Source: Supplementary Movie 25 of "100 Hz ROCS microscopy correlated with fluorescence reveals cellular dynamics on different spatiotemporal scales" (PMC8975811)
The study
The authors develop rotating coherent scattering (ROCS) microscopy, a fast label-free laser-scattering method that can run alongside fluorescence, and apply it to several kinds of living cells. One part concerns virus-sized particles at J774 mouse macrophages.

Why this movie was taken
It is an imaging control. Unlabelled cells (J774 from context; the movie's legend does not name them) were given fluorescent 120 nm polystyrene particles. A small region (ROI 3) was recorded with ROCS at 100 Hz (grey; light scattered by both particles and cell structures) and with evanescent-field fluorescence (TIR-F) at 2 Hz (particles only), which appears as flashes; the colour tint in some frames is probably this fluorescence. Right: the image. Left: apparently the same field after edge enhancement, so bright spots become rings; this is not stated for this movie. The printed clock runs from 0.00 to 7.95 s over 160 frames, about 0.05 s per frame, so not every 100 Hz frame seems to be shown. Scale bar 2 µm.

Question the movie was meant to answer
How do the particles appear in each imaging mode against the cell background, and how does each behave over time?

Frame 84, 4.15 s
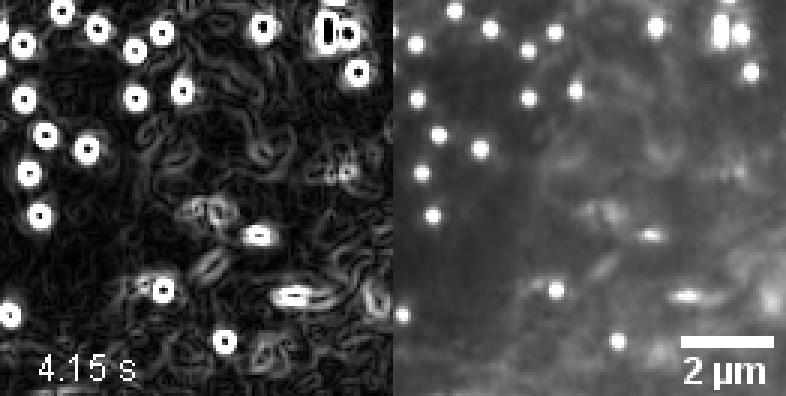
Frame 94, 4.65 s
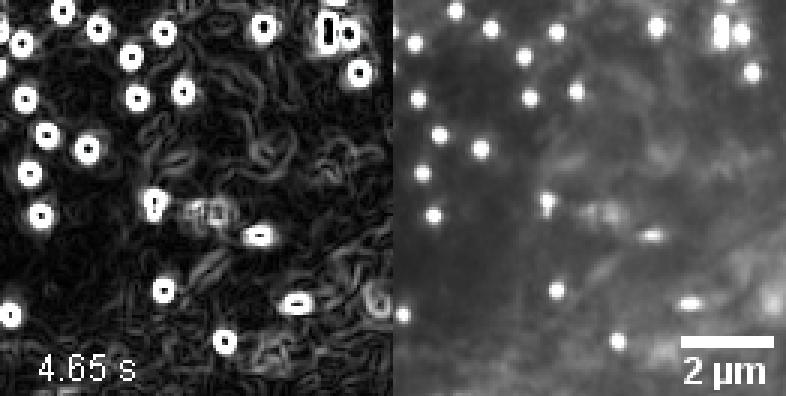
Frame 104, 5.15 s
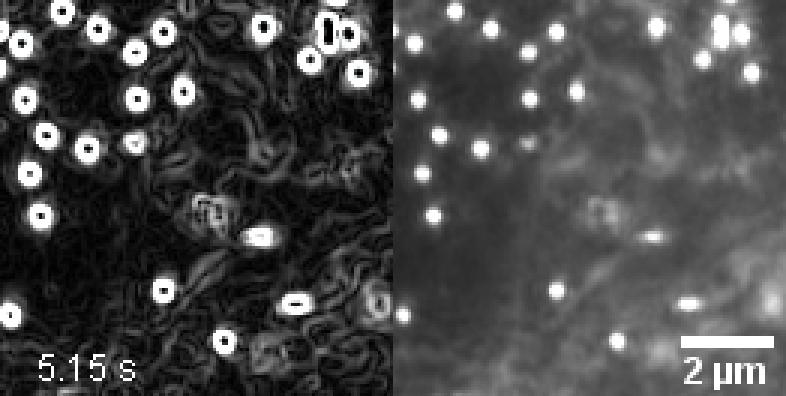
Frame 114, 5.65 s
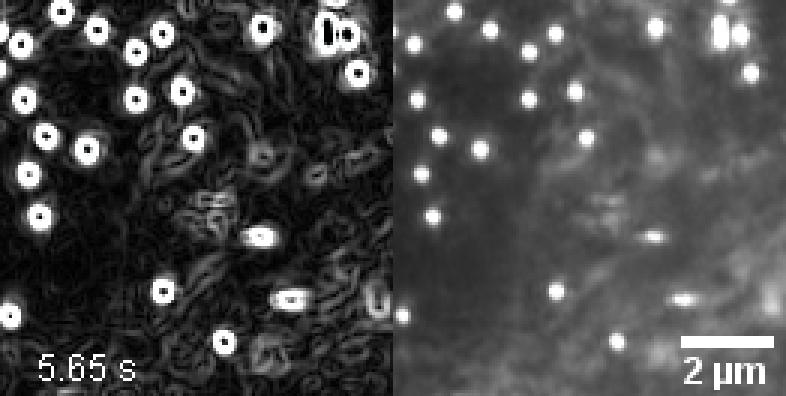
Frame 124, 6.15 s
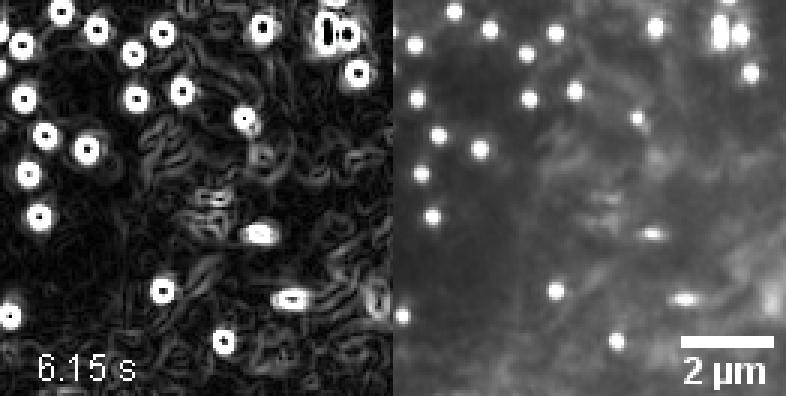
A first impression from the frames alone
A mobile bead stays near the surface for seconds, as if confined vertically or weakly attracted. Seen: a mobile bead is compact or only briefly diffuse from 4.00 to about 4.80 s, and coincides with fluorescence at 4.00 and 4.50 s. After about 0.35 s without a clear identification, a scatterer reappears at 5.15 s within about 0.3 µm of its compact position at 4.75 s. From there a bead can be followed to 6.35 s. Established: a 120 nm bead in water (about 4 µm²/s) should drift well over 1 µm in height within 0.8 s and leave focus and the evanescent field. Inference: something may keep it low, such as a cell overhang forming a thin fluid cleft, or repeated weak contacts with the surface. Many of its steps (0.4-0.5 µm per 0.05 s) are also shorter than bulk diffusion predicts, which suits drag near a wall. A particle kept under a cell edge would meet many binding sites, which matters for how virus-sized particles find receptors. Selection bias weakens the case, because only beads that stay low can be followed, and several beads could be involved.

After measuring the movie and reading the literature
One wandering bead with brief stops, uncertain clock
One virus-sized bead beside a macrophage, whose path the paper already draws, wanders with brief stops; a trap under the cell is not shown, and the "seconds" it stays rest on a movie clock that a companion movie contradicts five-fold.

What could not be tested comes first: the bead's height, its identity through the gap, matched cell-free glass, any cleft, and the true frame interval. The claims below concern 1 bead path in 1 recording.

The path is real. In Movie 25 a mobile scatterer enters the dark centre at frame 81, visits the lower bead, climbs along the cell border, is lost at 98-102, reappears touching an upper-left bead at 103, crosses to the right and stops near 126. Fluorescence marks it in 4 of 5 flashes. The paper already draws this path in orange in Fig. 6f.

"For seconds" is doubtful. Movie 22 is the full field of the same recording (10 of 10 tested frames match) and Movie 23 a crop of it (8 of 8 match), yet Movie 23 counts 0.01 s per frame and the others 0.05 s. The event lasts 0.47 or 2.35 s. Smeared bead images favour the faster clock; the 2 Hz label, the uncorrelated steps and the lack of streak alignment do not. At the faster clock the bead moves at 2-5 um2/s, normal in water; at the slower, 0.4-1 um2/s, consistent with the five-fold viscosity used in the paper.

The reappearance needs no trap. A simulated free walker above a reflecting floor re-enters the visible layer within seven frames about two times in three, some 0.4 um away. But pure diffusion does not explain everything: among 177 mobile tracks the long runs are too common relative to the short ones for any single layer depth tried. Something prolongs some runs.

In this bead the likely something is visible: it stands still at 114-119, almost so at 85-87, and for good from 126, between steps of 0.3-0.36 um per frame. Stops are seen; adhesion is inferred; receptors are untested. This supports the first reader's weak-contact idea, not the cleft.

For the cleft there is one lead: 8 of 27 mobile tracks over textured areas last at least 8 frames, against 12 of 126 over dark areas (p=0.010). Illumination, cell texture and sticking are uncontrolled, so it stays a lead.

Transient contacts of virus-like particles with cells have been measured in 3D (reviewed in PMC13211491). Nothing biological is new here. The practical result is a caution: clocks, scale bars (27.0 versus 21.4 px/um) and particle labels disagree between Movies 22, 23 and 25, so rates should come from the raw data.

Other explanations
1. Repeated weak surface contacts (the first reader's second idea): arrests at 85-87, 114-119 and from 126 are seen in this 1 bead; binding is inferred. About 70% as a contributor; part of the best explanation, and the reason for "partly supported".
2. Thin cleft under a cell overhang: for, tracks over textured areas last longer (mean 6.3 versus 4.0 frames, p=0.002; >=8 frames in 8 of 27 versus 12 of 126, p=0.010) with smaller steps (0.35 versus 0.42 um rms). Against, long runs also occur over dark areas; uneven illumination, shifting cell texture and sticking could give the same difference. Dark areas were not proven cell-free. About 15%.
3. Slow diffusion at true 50 ms spacing through viscosity or wall drag (D 0.4-1.0 um2/s); the paper uses a five-fold viscosity in its estimates. About 30%; compatible with 1.
4. Two or more beads joined at the gap: not excluded. The published track joins them, but a tracker can link wrongly. About 20%.

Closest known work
Nearest: PMC8975811 (source, opened): same bead and path in Fig. 6f; adds no residence time or D. PMC13211491 (review, opened by keyword): says 3D-TrIm measured virus-like-particle diffusivity against distance from the cell and millisecond-scale transient contacts. Same: mobile virus-sized particle with brief contacts; differs: tracked in 3D with secure identity, and viral rather than plastic. Left as new: nothing biological; only the mismatch of clocks, scale bars and particle labels between Movies 22, 23 and 25. Seen as abstracts only, not opened: PMC4964612, PMC12100722, PMC2952625.

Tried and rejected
Streak direction versus travel: no alignment in the data (-0.04 +/- 0.04), simulated signal only 0.0-0.2, and the first shape measures were corrupted by tiny blobs; replaced by elongation with a minimum area. Fluorescence spot size as a clock: inconclusive, its exposure in this movie is not stated. Frame interval from Fig. 6f vertices: figure too coarse. First dark-versus-textured comparison without brightness and step filters gave the same direction (dark 6 of 178, mid 8 of 30 at >=10 frames) and was replaced by the filtered one. My earlier wording that simple diffusion reproduces the run lengths was too strong and is withdrawn.

